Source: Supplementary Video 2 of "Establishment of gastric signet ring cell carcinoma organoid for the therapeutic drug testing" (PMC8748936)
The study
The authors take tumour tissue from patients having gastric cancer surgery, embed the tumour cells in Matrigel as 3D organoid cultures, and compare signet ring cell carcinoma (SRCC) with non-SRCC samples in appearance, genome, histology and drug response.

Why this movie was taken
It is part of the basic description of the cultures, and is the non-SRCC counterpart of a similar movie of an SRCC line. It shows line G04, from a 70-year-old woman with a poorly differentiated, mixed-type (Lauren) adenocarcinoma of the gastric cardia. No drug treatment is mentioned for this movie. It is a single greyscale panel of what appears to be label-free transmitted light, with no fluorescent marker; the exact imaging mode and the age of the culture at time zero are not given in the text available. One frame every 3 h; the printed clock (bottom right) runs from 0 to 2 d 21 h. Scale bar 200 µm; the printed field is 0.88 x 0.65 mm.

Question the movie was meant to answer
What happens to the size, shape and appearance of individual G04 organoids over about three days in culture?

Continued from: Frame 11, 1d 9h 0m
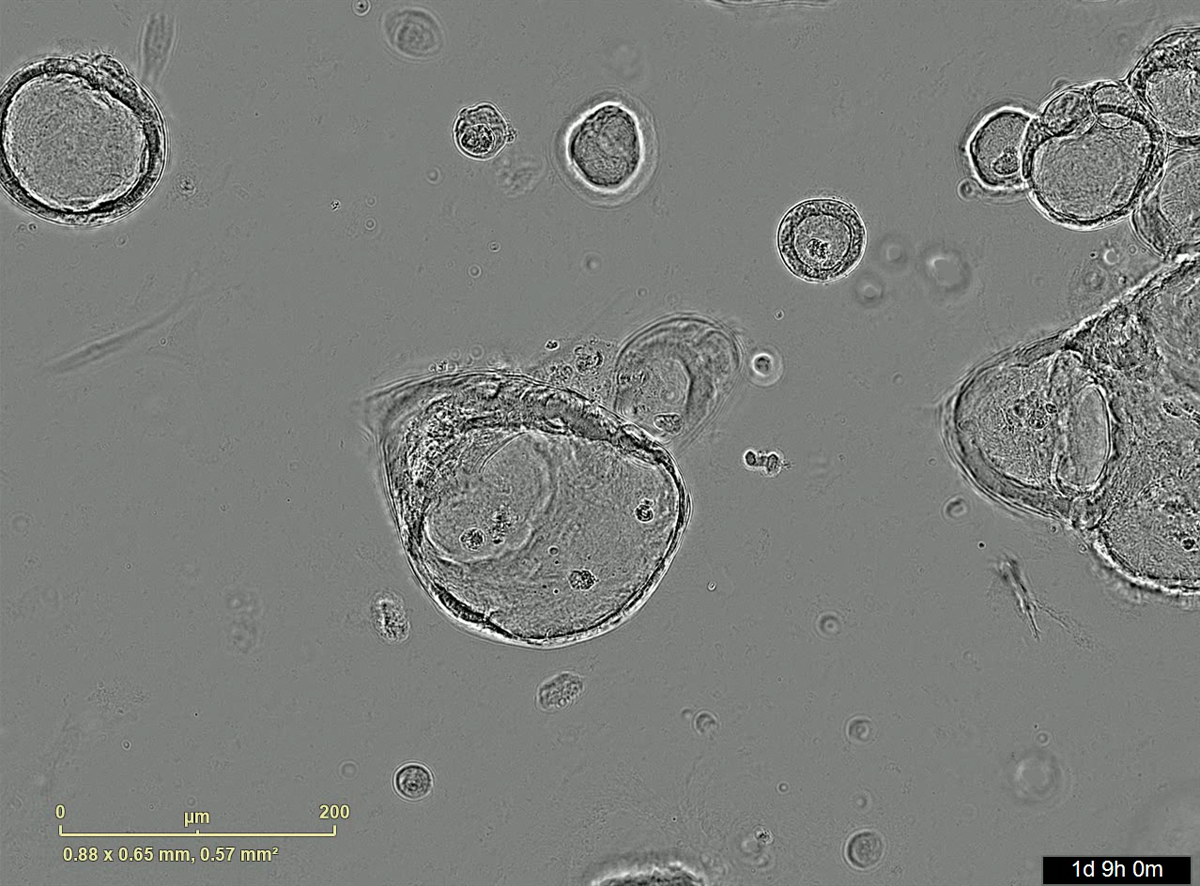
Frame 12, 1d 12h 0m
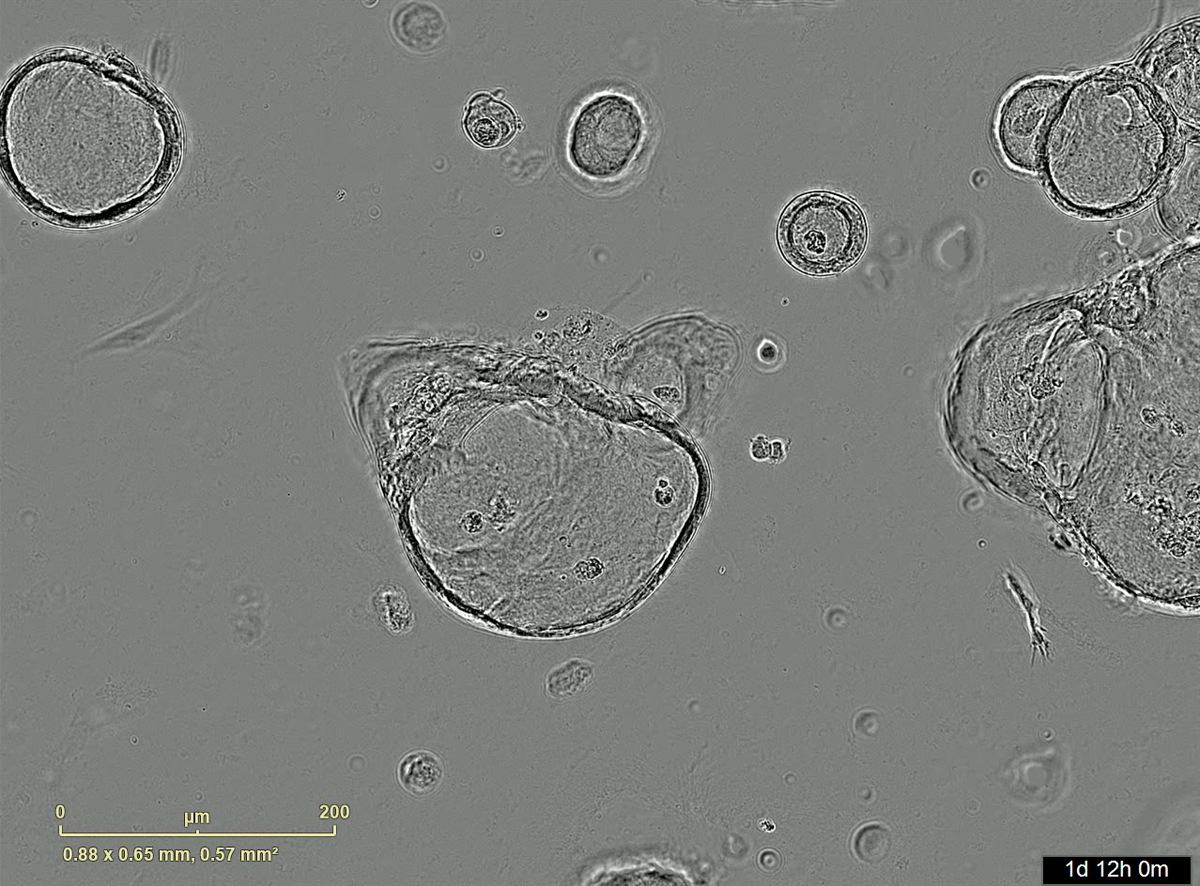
G04 epithelium keeps merging its lumens, but its growth is now clearly lopsided. In the multilumen edge organoid, the two small upper chambers no longer stand apart; the large chamber grows from about 65 to 95 µm tall into their space, with a curved flap inside that is probably a septum remnant. Its small neighbour, pressed against it at 1d 9h, now shares a smooth outer contour along their upper side, with a wall still between the lumens, probably an early fusion of two organoids. The large edge organoid likewise replaces granular tissue between compartments with a broad space holding debris clumps. In the central organoid, most of the curved internal edge fades, leaving an upper arc, which fits near-complete merging, although focus could hide part of it.

Allowing for a shared drift, the central organoid's right wall moves out about 10 µm and its base hardly shifts, whereas the tapered corner advances over 20 µm. Granular cells concentrate there, so pulling on the gel or cell crowding may add to lumen pressure. This corner has not reversed, so calling all the outward points transient was premature. The formerly two-chambered organoid grows roughly 8% in height with its single cavity intact, consistent with continued fluid filling.

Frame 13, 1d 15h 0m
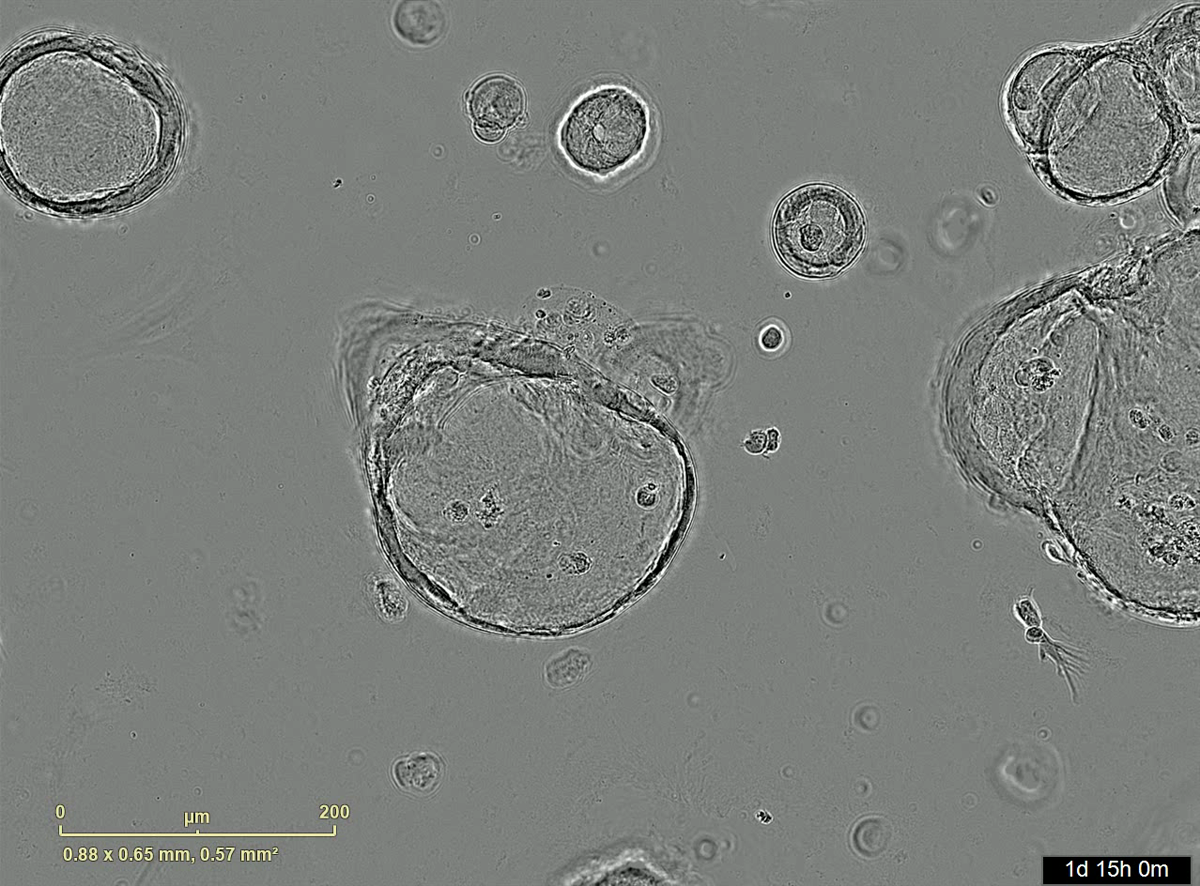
The central organoid is rounding out as its lumen expands into the granular shoulder below the tapered corner. The left wall moves outward about 15-20 µm while the right wall draws in slightly, so overall width grows little. The compact bodies persist, with no visible clearance, and move about 8-10 µm the same way as the left wall, so part of this change is probably a shift of the whole organoid. The granular tissue narrows into a curved band, probably as crowded cells spread along the wall under fluid pressure. The corner itself is blurred, so whether traction there continues is unclear.

The multilumen edge organoid and its small neighbour now sit inside one smooth rim, the neighbour reduced to a half-moon compartment behind a shared wall, which strengthens the case for fusion. The large edge organoid keeps a long, straighter partition between its debris-containing compartments, so the broad space I described at 1d 12h did not mean full merging. Its rim and that of the formerly two-chambered organoid both look thicker, but this probably reflects a shared focal shift.

The right-hand spindle cell now has two rounded bodies in a row and a fan of fine processes reaching about 50 µm. Division, contraction around a bulging nucleus or early fragmentation are all possible; its next shape should help separate them.

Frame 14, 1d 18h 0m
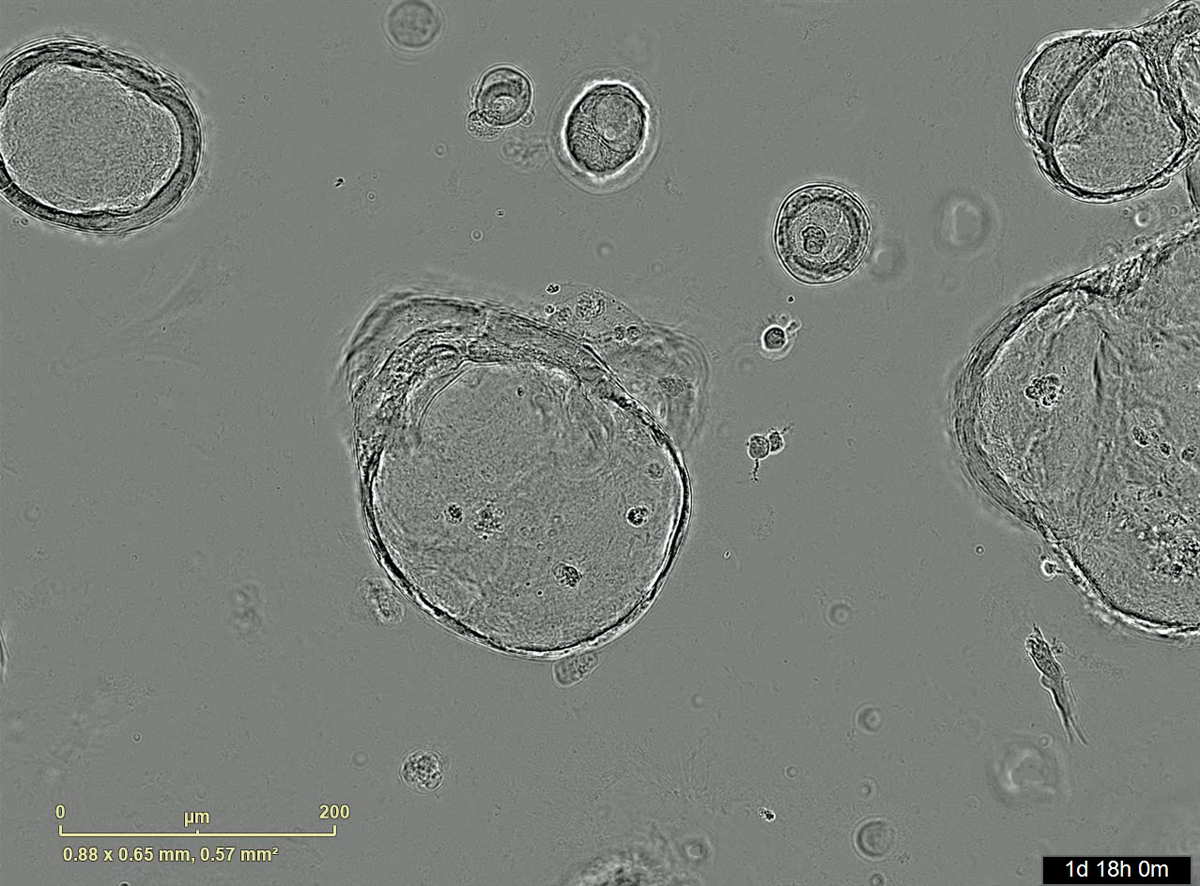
The central organoid is still rounding out: its base moves down about 10-13 µm, reaching the small cell cluster below, while its width stays near 238 µm. The tapered corner is now a blunt, smooth-edged shoulder, so its outward pull, if any, has not continued, which fits lumen pressure and wall tension spreading the crowded cells. The granular band there persists, however, so this region remains thicker than the stretched base.

A dense colony about 60-65 µm across shows a rounded chamber about 35 µm across, sharper than the faint outline it already had at 1d 12h. It may be enlarging a lumen, or simply coming into focus. In the large edge organoid, the long partition fades along its lower half and the blunt end draws back about 10 µm. Given the earlier reversal, septum loss is not established.

The right-hand spindle cell is again one elongated body, about 85 µm long and shifted toward its former fan of processes. This favours contraction followed by migration over division or fragmentation. Nearby, a cell pair extends thin, beaded processes and a round cell forms small buds; these could be exploratory protrusions or early death.

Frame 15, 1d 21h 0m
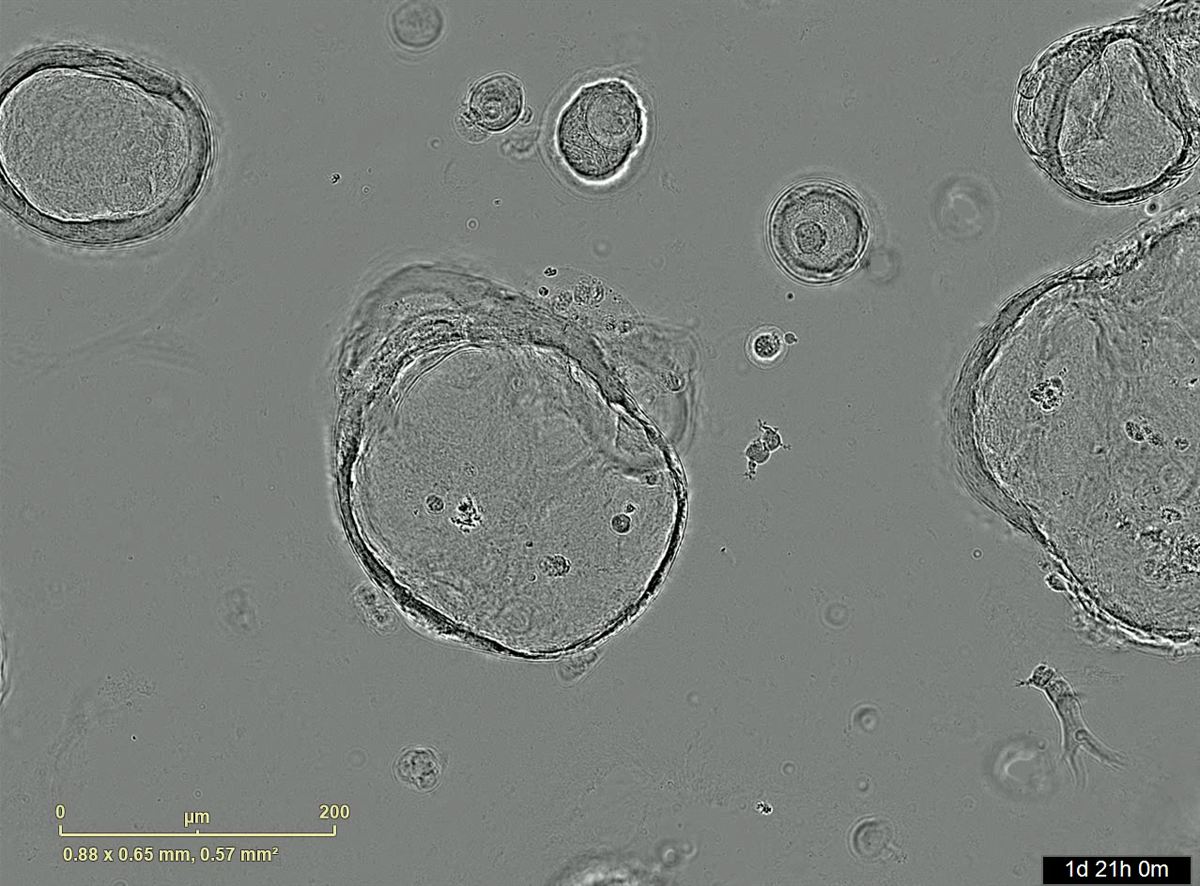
Fluid filling is pushing the central organoid outward where its wall was thickest. Allowing for a shared drift, its left wall moves out about 14 µm and the right wall hardly at all, widening it from about 238 to 253 µm. The blunt shoulder becomes a broad dome, though its outer edge is blurred. Granular tissue remains thick there, so spreading is incomplete and division may contribute. The compact bodies shift left with the expanding side, suggesting they float in the lumen. A thin internal edge now encloses a small pocket by the right wall, perhaps a fold or septum remnant, so chamber merging may not be complete.

The formerly two-chambered organoid also expands, roughly 5% in height, around its single cavity. The small dense colony keeps its rounded chamber, supporting real lumen opening.

The right-hand spindle cell lengthens to about 100 µm with branched processes at both ends, probably probing the gel. The budding cell is rounder, with one small body beside it; its buds may have retracted or detached, leaving its fate open.

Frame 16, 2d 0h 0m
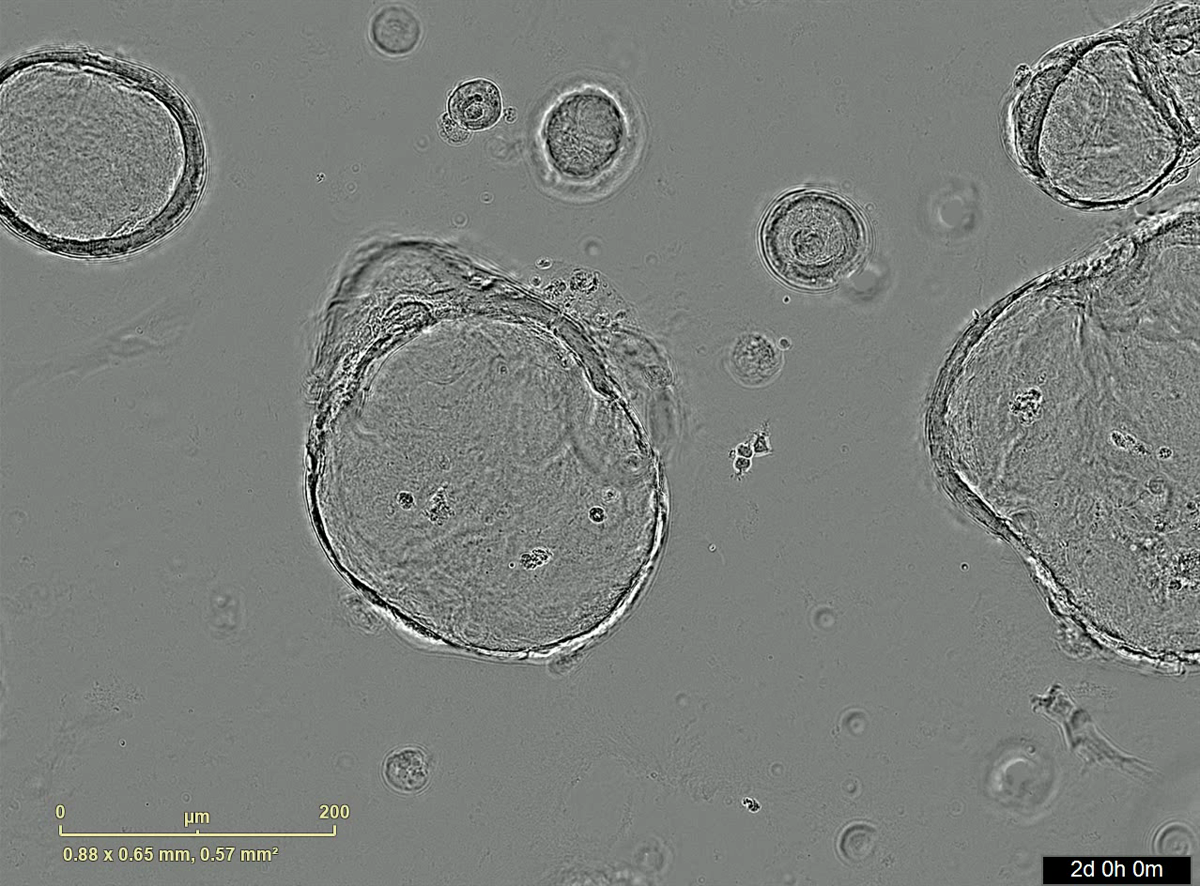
The central organoid grows mainly by carrying its thick granular shoulder outward. Allowing for drift, the shoulder's outer edge and the lumen boundary beneath it both rise about 20 µm and the left wall moves out about 11 µm. The base stays put and the right side draws in slightly. Because the granular band keeps its thickness, cells there have not simply spread thin; division may be supplying tissue while fluid pressure enlarges the lumen. The compact bodies shift the same way again, supporting free suspension. The pocket edge by the right wall fades into faint folds, so a partition may be flattening there. The neighbouring cyst is now only a narrow, blurred rim against that same wall, so it has been compressed, emptied or carried to another depth.

The two joined edge organoids look more like one body, with the smaller one's cavity squeezed to a thin crescent. The large edge organoid advances about 10 µm, still partitioned, and the single-cavity organoid gains about 4% in height as its wall thins. The dense colony's chamber is no longer distinct, probably through focus or rotation.

The spindle cell shifts about 20 µm away from the large organoid, withdrawing one end while extending the other, consistent with migration. The formerly budding cell looks larger and granular, suggesting swelling, though blur contributes.

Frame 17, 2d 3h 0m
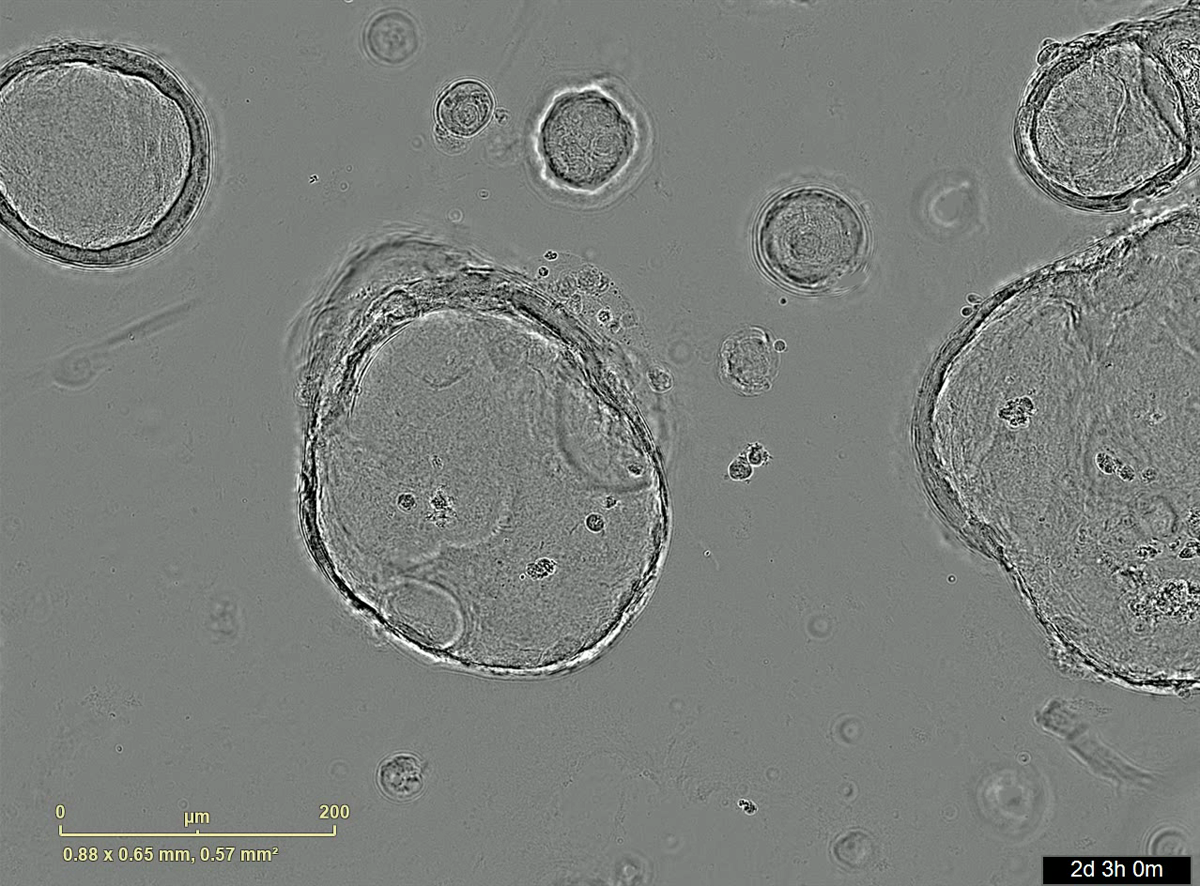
Fluid filling still inflates the central organoid, and its growth is now spread around the wall rather than confined to the shoulder. Allowing for drift, the base moves down about 9 µm and the width rises from about 259 to 269 µm. The shoulder's granular tissue draws into a smoother arc along the lumen, suggesting crowded cells are beginning to spread, although its outer edge is blurred.

The pocket by the right wall is sharply bounded again, so its partition was probably not flattening at 2d 0h. An oval outline about 50 µm wide also appears at the lower-left wall, where a cell cluster lay outside. It could be a fold, a small lumen or that cluster overlapping the organoid.

The two joined edge organoids now have a single rounded outer wall. The crescent cavity of the smaller one has gone, leaving only a thin curved sheet across the common lumen, so fusion of neighbours has probably run to completion here.

The single-cavity organoid gains roughly 7% in height, and the large edge organoid extends about 7-10 µm at its side and base, so expansion is shared. Its partition looks fainter, but earlier reversals argue against calling it lost. The cell pair with beaded processes has rounded up, through retraction or early death, while the granular cell has ballooned to about 40 µm, roughly twice its 1d 18h width, which points to lytic swelling.

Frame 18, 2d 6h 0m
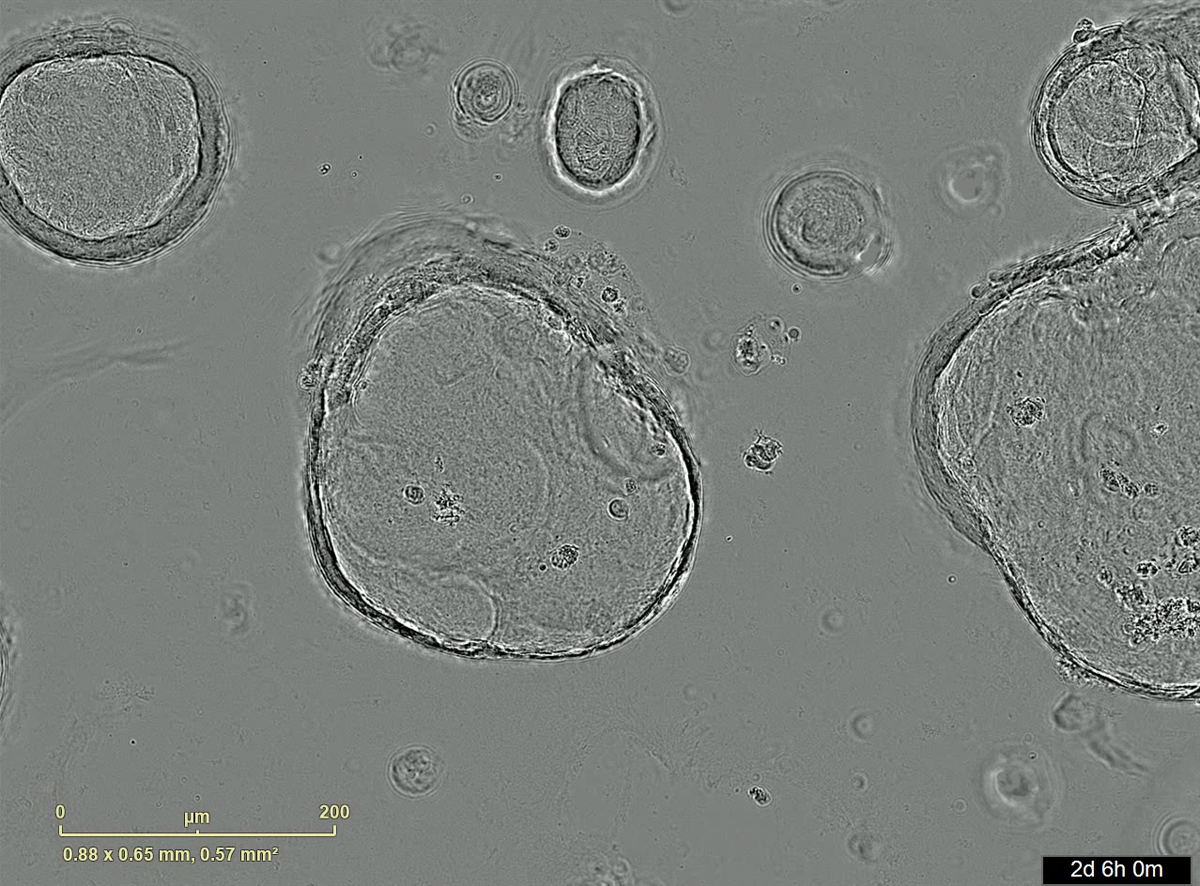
Fluid filling is reshaping the central organoid's wall as well as enlarging it. Allowing for drift, its right wall moves out about 15 µm and its lower-left wall a similar distance, raising the width from about 269 to 286 µm, while the base flattens. The oval outline at the lower left opens into an arc enclosing a much broader pocket against that bulging wall. This favours an expanding lumen, perhaps contributed by the outside cluster, over a simple fold. The right pocket also persists, so compartments remain. Outside that pocket the cyst can no longer be made out, although a granular body that lay within its outline still sits outside the wall.

The lumen boundary rises about 9 µm beneath a nearly stationary shoulder edge, suggesting its cells are now spreading. The compact bodies move apart as the organoid widens, so they may stick to its lining, which weakens my free-suspension reading.

The large edge organoid expands by roughly 10 µm. Outside, the swollen granular cell has shrunk to a ragged clump with loose bodies and the rounded pair has become ragged, making death the likelier fate of both. The spindle cell now appears as a rounded body and a separate streak; division, fragmentation or two overlapping cells are possible, and blur prevents a choice.

